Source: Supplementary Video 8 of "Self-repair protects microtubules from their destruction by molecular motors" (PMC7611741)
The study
The authors use purified proteins, with no cells, to study the interplay between microtubules and moving molecular motors. In gliding assays, motors are fixed to the glass of a flow chamber and, when given ATP, propel microtubules across the surface.

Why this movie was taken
It compares gliding on human kinesin-1 without (left panel) and with (right panel) free tubulin dimers in solution (14 µM in the methods). The microtubules have a central GDP-tubulin part that is not stabilised, and short GMPCPP-tubulin caps that protect both ends. They contain 20% fluorescent tubulin and appear white on dark; the free tubulin is unlabelled, so it is not seen directly. The motors are not visible either. The panels are separate fields. Epifluorescence, 20x objective, one image every 5 s for 15 min; ATP is added at time 0. The clock is printed at top right (min:s). Scale bar 100 µm.

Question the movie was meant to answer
Does free tubulin in solution change what happens to capped GDP microtubules, in number, length or movement, while they glide on kinesin-1?

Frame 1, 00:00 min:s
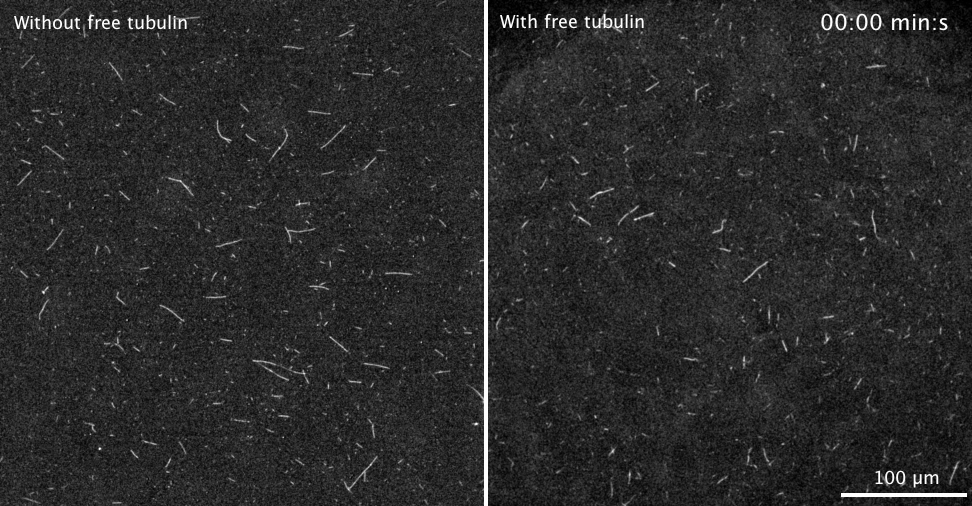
Kinesin-1 motors fixed to the glass hold capped microtubules at the surface. Each motor uses ATP to step toward a microtubule's plus end, so in gliding assays generally the filament is pushed along with its minus end leading.

These filaments are built to be vulnerable. Their GDP-tubulin core is under strain and would quickly peel apart from an exposed end, and only the GMPCPP caps prevent this. A filament should therefore survive as long as its caps stay on and its shaft stays intact. Walking motors might strain the shaft or loosen dimers from it. Free tubulin might fill such gaps, or regrow exposed ends, before the core falls apart. The movie tests whether its presence changes survival, length or gliding.

At ATP addition, both fields hold many separate, randomly oriented microtubules, from barely resolved pieces to filaments of roughly 20–30 µm. Most are straight or gently bent, and a few are kinked or cross a neighbour. The smallest specks could be short microtubules, fragments or aggregates. One frame cannot show whether gliding has begun. The field without free tubulin starts with more long, distinct filaments, while many with free tubulin are shorter and fainter, so each population is best judged against its own start.

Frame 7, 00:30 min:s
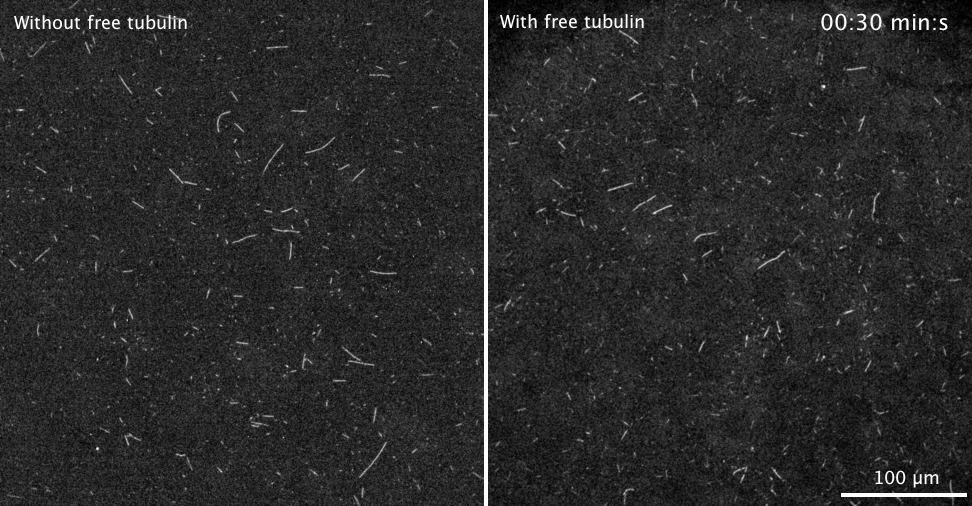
Kinesin-1 is now propelling the microtubules in both fields. Well-resolved filaments slide mostly along their own axes, in different directions, so this is motor-driven gliding rather than flow or stage drift. Filaments advance at about 0.43 µm/s without free tubulin and already somewhat slower, about 0.39 µm/s, with it. Some shafts bend into hooks or turn, as when motors push from behind while the leading tip swings before binding the next motor.

Survival diverges from the start. Without free tubulin, the long crossing pair in the lower centre is eaten away over about 30 s: one filament shortens from its trailing end while its tip glides on, the other from its leading end. At least three more long filaments shrink in the same way, and the field loses about a fifth of its total microtubule length. Progressive shortening is what an exposed GDP core should do after cap loss or shaft breakage, and fits simple detachment poorly.

With free tubulin, total length does not fall and the prominent long filaments glide on at nearly unchanged length. That fits protection, though neither shaft repair nor unlabelled regrowth is visible.

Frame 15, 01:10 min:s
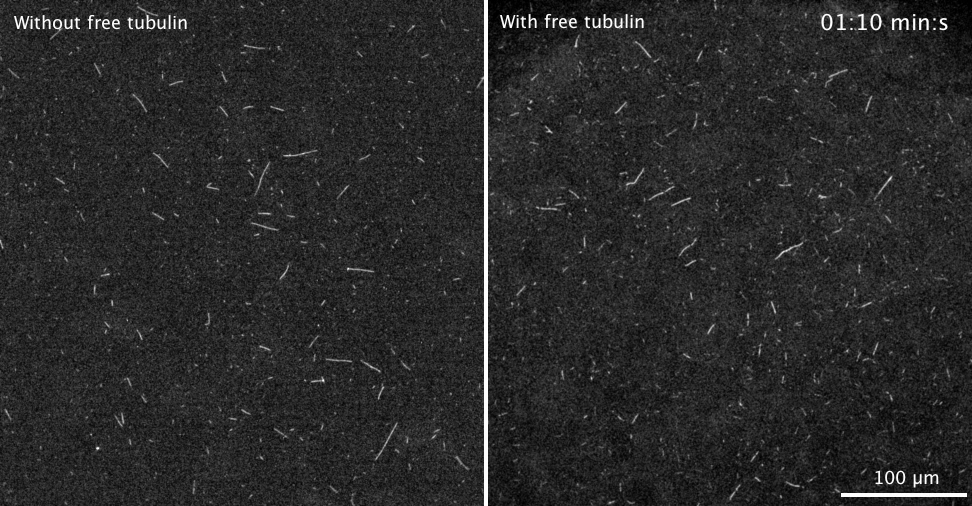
Kinesin-1 keeps propelling both populations, at about 0.46 µm/s without free tubulin and 0.39 µm/s with it, so free tubulin does not block the motors but goes with slightly slower gliding.

Without free tubulin, the losses continue across the field. Total microtubule length drops by about another fifth in these 40 s, and filaments longer than 15 µm fall from about 30 to 20. A filament of about 20 µm near the centre is eaten back from its trailing end to a speck, and the hooked filament near the top straightens and then shortens from about 22 to 7 µm, mostly after 00:55. The longest filament near the bottom and several others of about 20–30 µm keep their full length, and a crossed pair simply glides apart. Each filament therefore seems to stay intact until a breach, then goes within tens of seconds.

With free tubulin, total length is unchanged and the followed long filaments persist. One hook straightens, while other shafts become kinked or wavy, probably as unevenly spaced motors redirect the leading tip and the rest follows. This bending may strain the lattice, but neither damage nor repair can be resolved.

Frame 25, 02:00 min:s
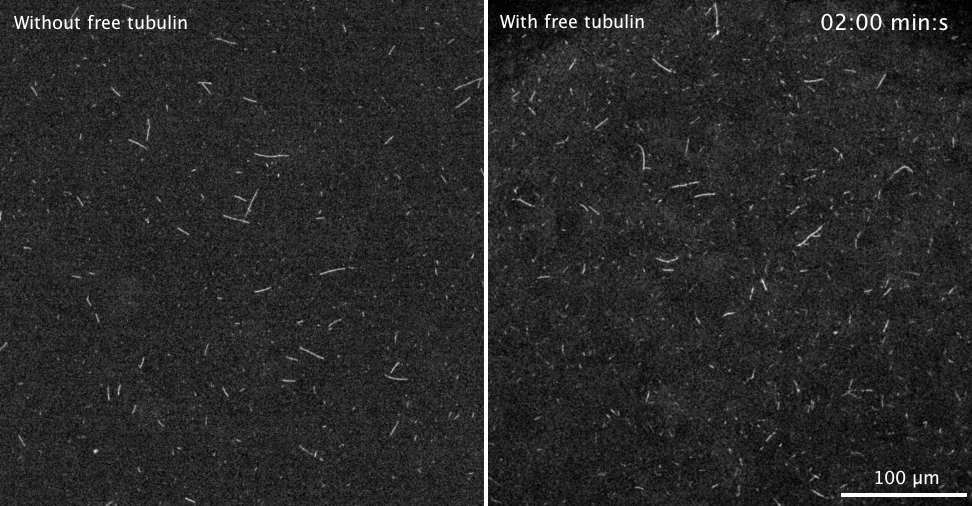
Kinesin-1 keeps pushing both populations, at about 0.47 µm/s without free tubulin and 0.40 µm/s with it, and the longest microtubule without free tubulin now breaks down. This filament near the bottom glides on at about 34 µm until 01:50. By 01:55 a gap has opened in its leading half, leaving a small leading scrap and a trailing piece of about 15 µm, which is down to about 10 µm at 02:00. Losing half its length in 5 s fits a breach within the shaft, with GDP lattice peeling from both new ends, better than a lost cap alone.

Failure is filament by filament, because others of about 20–27 µm in that field glide on at nearly full length, but it is not rare. About half of the starting microtubule length there has gone by 02:00.

With free tubulin, total length is essentially unchanged, and the followed long filaments persist even as several curve strongly and one bends into an arch. Bending alone has therefore not destroyed them. The fork on the wavy filament is probably a crossing neighbour.

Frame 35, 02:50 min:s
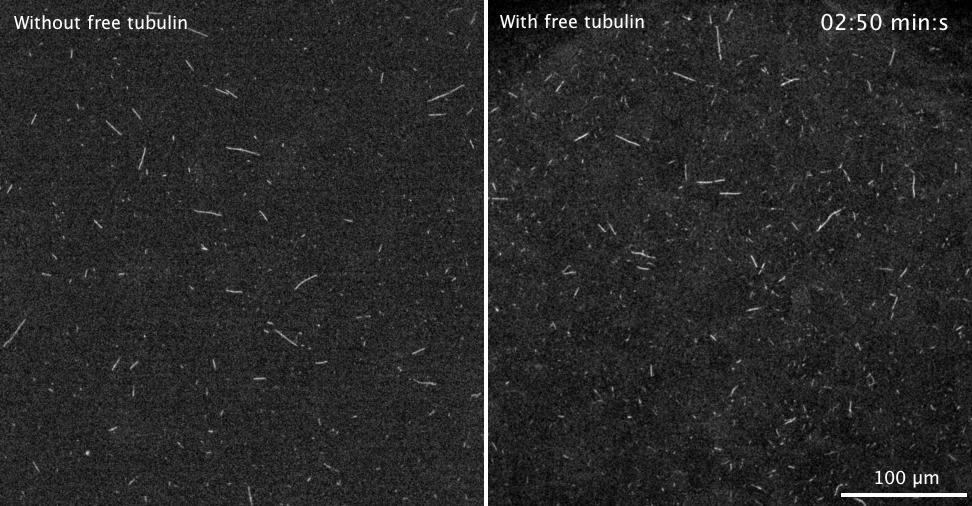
Kinesin-1 continues to drive both populations, at about 0.47 µm/s without free tubulin and 0.40 µm/s with it, and without free tubulin another long microtubule fails during gliding. Two filaments of roughly 20 µm each meet near the centre of that field. One glides away at full length, while the other shortens from about 02:10 and is gone by 02:25. Loss this fast fits exposed GDP lattice peeling back, perhaps after a cap was lost or the shaft broke, but overlap of the two hides where it began. The remnant of the longest filament shrinks to a speck within 10 s and then disappears, so a piece left by a break is not stable here. Failure is still selective, since at least five other filaments of about 15–27 µm persist. New ones glide in at the edges, so raw counts understate the loss.

With free tubulin, the followed long filaments endure. The arch swings round and straightens with little length lost, so strong bending was survivable and reversible. The fork resolves into one wavy filament, consistent with a crossing neighbour gliding off.

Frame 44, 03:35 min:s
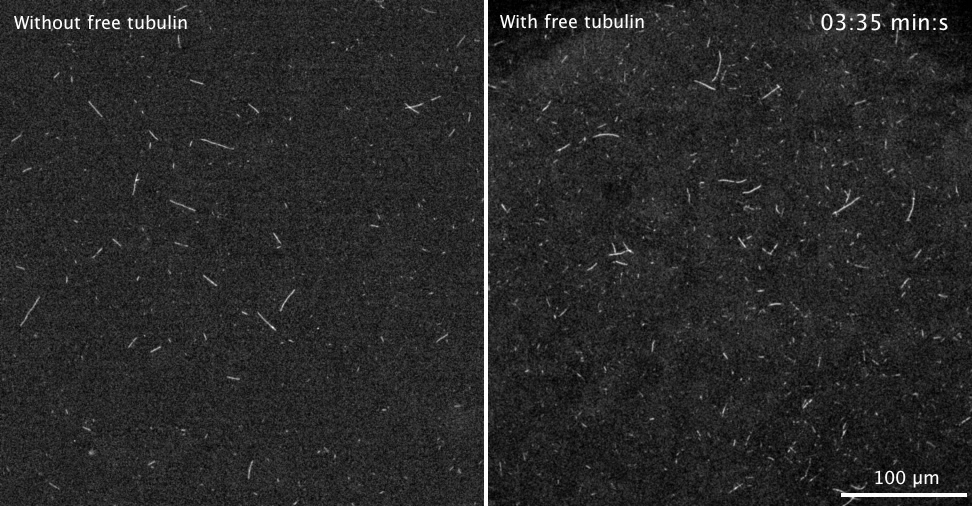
Kinesin-1 keeps both populations gliding, at about 0.47 µm/s without free tubulin and 0.41 µm/s with it, and without free tubulin one more long microtubule breaks within its shaft. The filament of about 30 µm toward the upper right still looks continuous at 03:30. By 03:35 a gap of several micrometres separates a small trailing piece from the leading part, which meets a shorter neighbour. A gap within the shaft points to lattice failure there, with GDP tubulin peeling from the new ends, rather than to loss of a cap. A filament of about 18 µm toward the lower right goes differently: from about 03:10 it is eaten back from its trailing end while its tip keeps gliding, and it is gone by 03:35, so it could have lost a cap or broken close to that end. At least five others of about 20–27 µm persist, so failure remains scattered and filament by filament, as expected if damage arises by chance.

With free tubulin, the followed long filaments survive at similar lengths. One bends again into an arch and another curves as it meets a neighbour. New forks there form as filaments converge, so they are not breaks.

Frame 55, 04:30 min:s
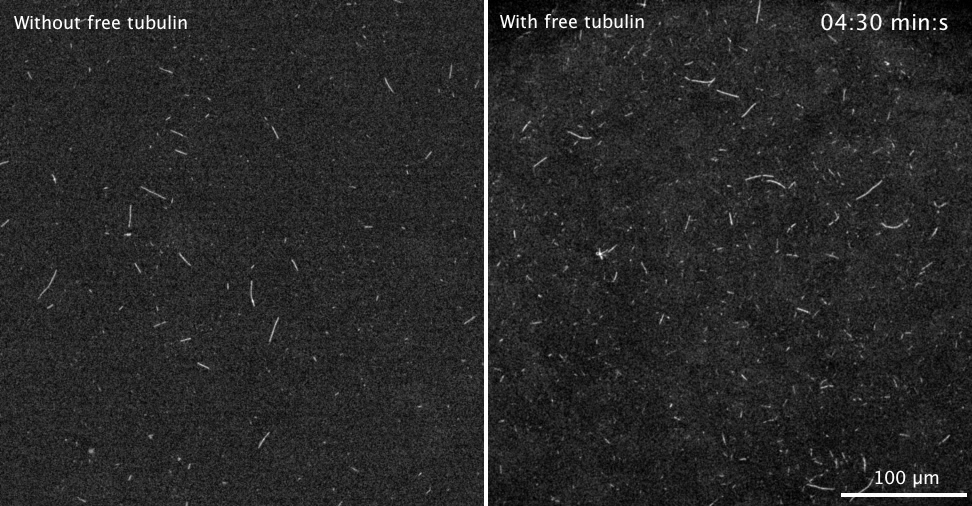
Kinesin-1 keeps both populations gliding, at about 0.47 µm/s without free tubulin and 0.41 µm/s with it, and without free tubulin another shaft gives way in its middle. One filament of about 26 µm above the centre of that field holds its length until 04:20, although its trailing half looks fainter. A gap opens near its middle at 04:25, and by 04:30 the trailing half has gone, leaving about 11 µm that still glides. That sequence fits a break in the GDP shaft followed by fast peeling, not sudden detachment. At the earlier gap toward the upper right, both pieces of the broken filament vanish by about 03:55 and only the neighbour of about 12 µm glides away, so breakage there cost the whole filament within about 20 s. About five others of roughly 17–24 µm survive.

With free tubulin, the followed long filaments persist through bending: one curves into a U, and another reverses its curvature. Several converging filaments bunch into a bright knot that stays put from about 04:10. Their leading tips were probably pinned, perhaps by inactive motors, while active kinesins kept pushing from behind. Apparent shortening at the knot may therefore be coiling or overlap, not depolymerisation.

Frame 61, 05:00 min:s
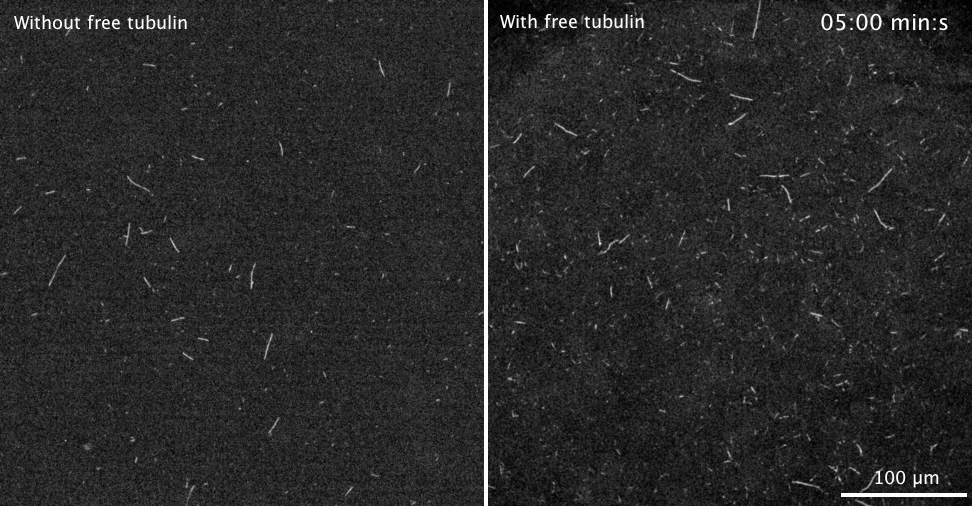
Kinesin-1 keeps both populations gliding, and the motor-driven knot in the field with free tubulin comes undone. From about 04:40 it opens into a V, and by 05:00 a short filament and a wavy line of about 25–28 µm are separating. Continued pushing probably freed the pinned tips. The wavy line looks like two parts in tandem, about 17 and 8 µm, with a dim point between them at 04:40–04:50, so it may be two filaments gliding in file or one with a weak point. Either way, crowding and sharp bending did not set off depolymerisation.

Elsewhere with free tubulin, the U opens toward a hook. The arch near the middle separates into two filaments that already ran side by side in earlier frames, so they were crossing neighbours and not a break. A filament at the top lengthens only because it glides into view.

Without free tubulin, no new long filament fails: at least four of about 20–26 µm persist. The 11 µm remnant above the centre, however, dwindles and is gone by 04:45, and total microtubule length still falls by more than a tenth. Losses therefore continue among shorter pieces, as expected if breaches strike at random.

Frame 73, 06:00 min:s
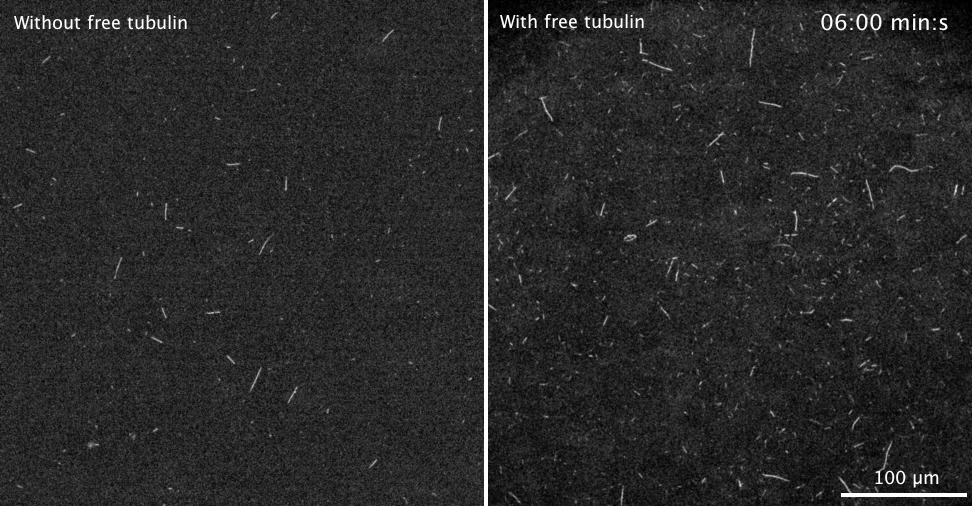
Kinesin-1 still drives both populations, at about 0.47 µm/s without free tubulin and 0.39 µm/s with it, and without free tubulin two of the longest microtubules fail in different ways. The filament of about 26–28 µm at the left of that field is whole at 05:05. A gap opens near its middle at 05:10, both halves shrink to stubs by 05:20, and all is gone by 05:25. This is a break in the GDP shaft, with lattice peeling from both new ends. Another of about 22 µm above and left of centre holds until 05:15, then is eaten back from its trailing end while its tip keeps gliding, and is gone by about 05:40; it could have lost its trailing cap or broken close to it. Two filaments of about 18–20 µm near the centre glide on, so failure remains scattered.

With free tubulin, the followed long filaments keep their length: a nearly straight one bends into an arch, while a neighbouring hook straightens. The wavy line freed from the knot parts at about 05:15 into a leading piece of about 8 µm that glides on and a longer piece that lags and coils into a small loop by 05:55. Neither piece shrinks from the ends that separate. If this was a break, its ends were protected, and if not, two neighbours simply parted.

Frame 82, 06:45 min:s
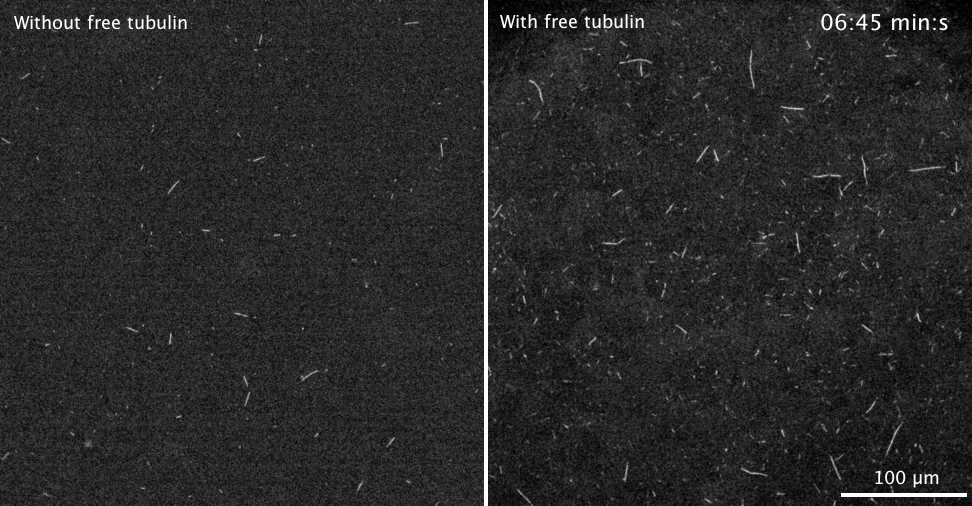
Kinesin-1 now takes part in the loss of three more long microtubules without free tubulin, while with it a coiled filament unwinds intact and glides on. Without free tubulin, a filament of about 17 µm left of centre loses its leading part by 06:15 and is gone by about 06:20. Another of similar length near the centre is lost by about 06:30, leaving at most small fragments. A third, lower down, holds at roughly 18–20 µm until 06:30, then drops to about 10 µm by 06:45. Its leading tip stops advancing while its trailing end still glides forward, so it peels at its leading end at about 0.5 µm/s. The longest clear survivors in that field are now only about 12–16 µm.

With free tubulin, the small loop opens into a hook by 06:15, then a nearly straight shaft of about 17 µm, the length it had before coiling. Tight coiling therefore cost it no visible length. The arch straightens to about 24 µm, and other long filaments persist. They glide somewhat slower, near 0.39 versus 0.47 µm/s, as they have since early on.

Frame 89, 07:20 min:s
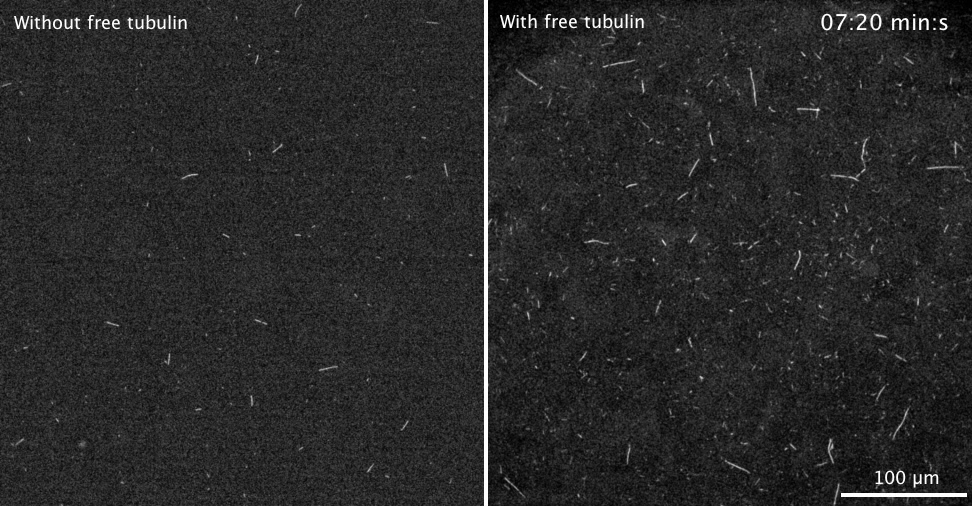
Kinesin-1 moves the surviving microtubules in both fields with little destruction in this interval. Without free tubulin, at least six filaments of roughly 8–15 µm glide on at nearly constant length. With the longer ones gone, this may be selection: a shorter GDP core offers fewer places for a breach, though some survivors could be stable remnants of broken filaments. The one clear loss is in the lower centre, where two pieces of about 10 µm lie end to end. The lower one, left from the filament that began to shrink earlier, dwindles to a stub by 07:00 and is gone by 07:05, while the upper one glides on intact. So shrinkage, once begun, ran to completion.

With free tubulin, filaments of about 22–29 µm persist. The hook at upper left straightens, and the apparent branch near the top glides off as a separate short neighbour, so it was a crossing. Two other shafts converge at the right with a short neighbour between their ends, which makes them look like one bent line, without evident loss.

The speed difference persists, roughly 0.38–0.39 µm/s with tubulin against 0.46 without. Free dimers might briefly occupy motors, but motor density or temperature could also differ between chambers.

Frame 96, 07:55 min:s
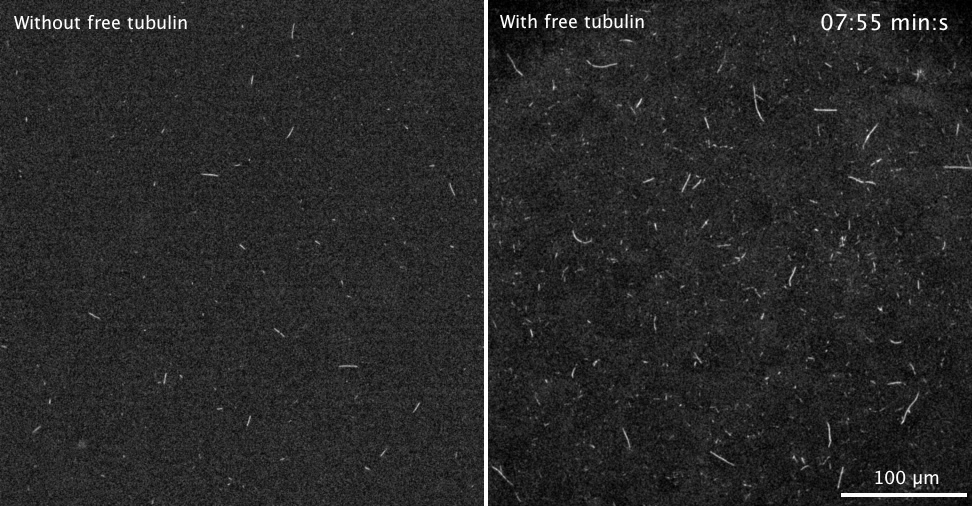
Kinesin-1 keeps both populations gliding, and without free tubulin one more microtubule is eaten away. Toward the upper right of that field, a filament of about 10 µm glides on until 07:35, then shortens from its trailing end while its tip keeps advancing, and is gone by 07:55. Shortness thus lowers the risk without removing it. About a dozen others of roughly 6–15 µm can be followed throughout, each advancing about 15–17 µm at nearly constant length, so motor activity alone is not quickly destroying these survivors.

With free tubulin, filaments up to about 28 µm persist, and a nearly straight one bends into a hook. The two shafts that met at the right separate, and the short piece between them glides off. It was already separate before they met, so it is a neighbour, not a breakage product. Near the centre right, short pieces bunch into a bright cluster, probably by crowding or pinning rather than growth.

The speed gap persists, about 0.37–0.41 µm/s with tubulin against 0.43–0.48 without, so it looks consistent between these fields, though its cause remains open.

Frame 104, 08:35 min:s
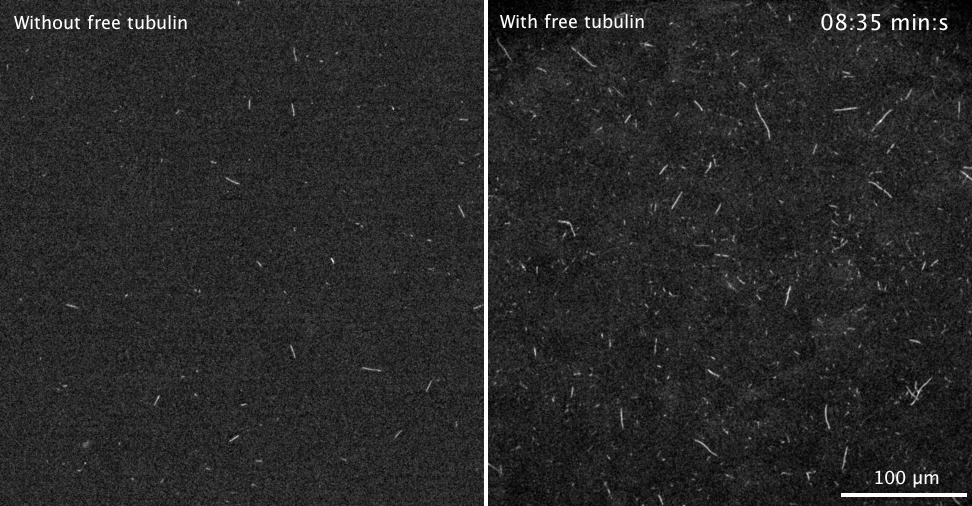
Kinesin-1 keeps both populations moving, and without free tubulin slow attrition continues among the short survivors. A filament of about 8–9 µm at lower left is intact at 08:25, half as long at 08:30 and gone by 08:35. Its signal stays bright while it shortens, so this fits GDP lattice peeling back and not fading. About a dozen others there, roughly 5–15 µm long, each advance about 18–20 µm at little-changed length. Most survivors withstanding another 40 s of motor stepping adds to the case that occasional damage, rather than motion itself, decides loss, and that less shaft offers fewer places for it.

With free tubulin, filaments up to about 28 µm persist. One hook straightens, while another straightens and then bends sharply again. The bright cluster near the centre right spreads into separate short pieces, supporting crowding or temporary pinning over growth. At lower right, a long filament forks from about 08:10 and becomes a splayed group; converging neighbours are likely, but breakage remains possible.

Speeds remain about 0.35–0.41 µm/s with tubulin and 0.45–0.49 without.

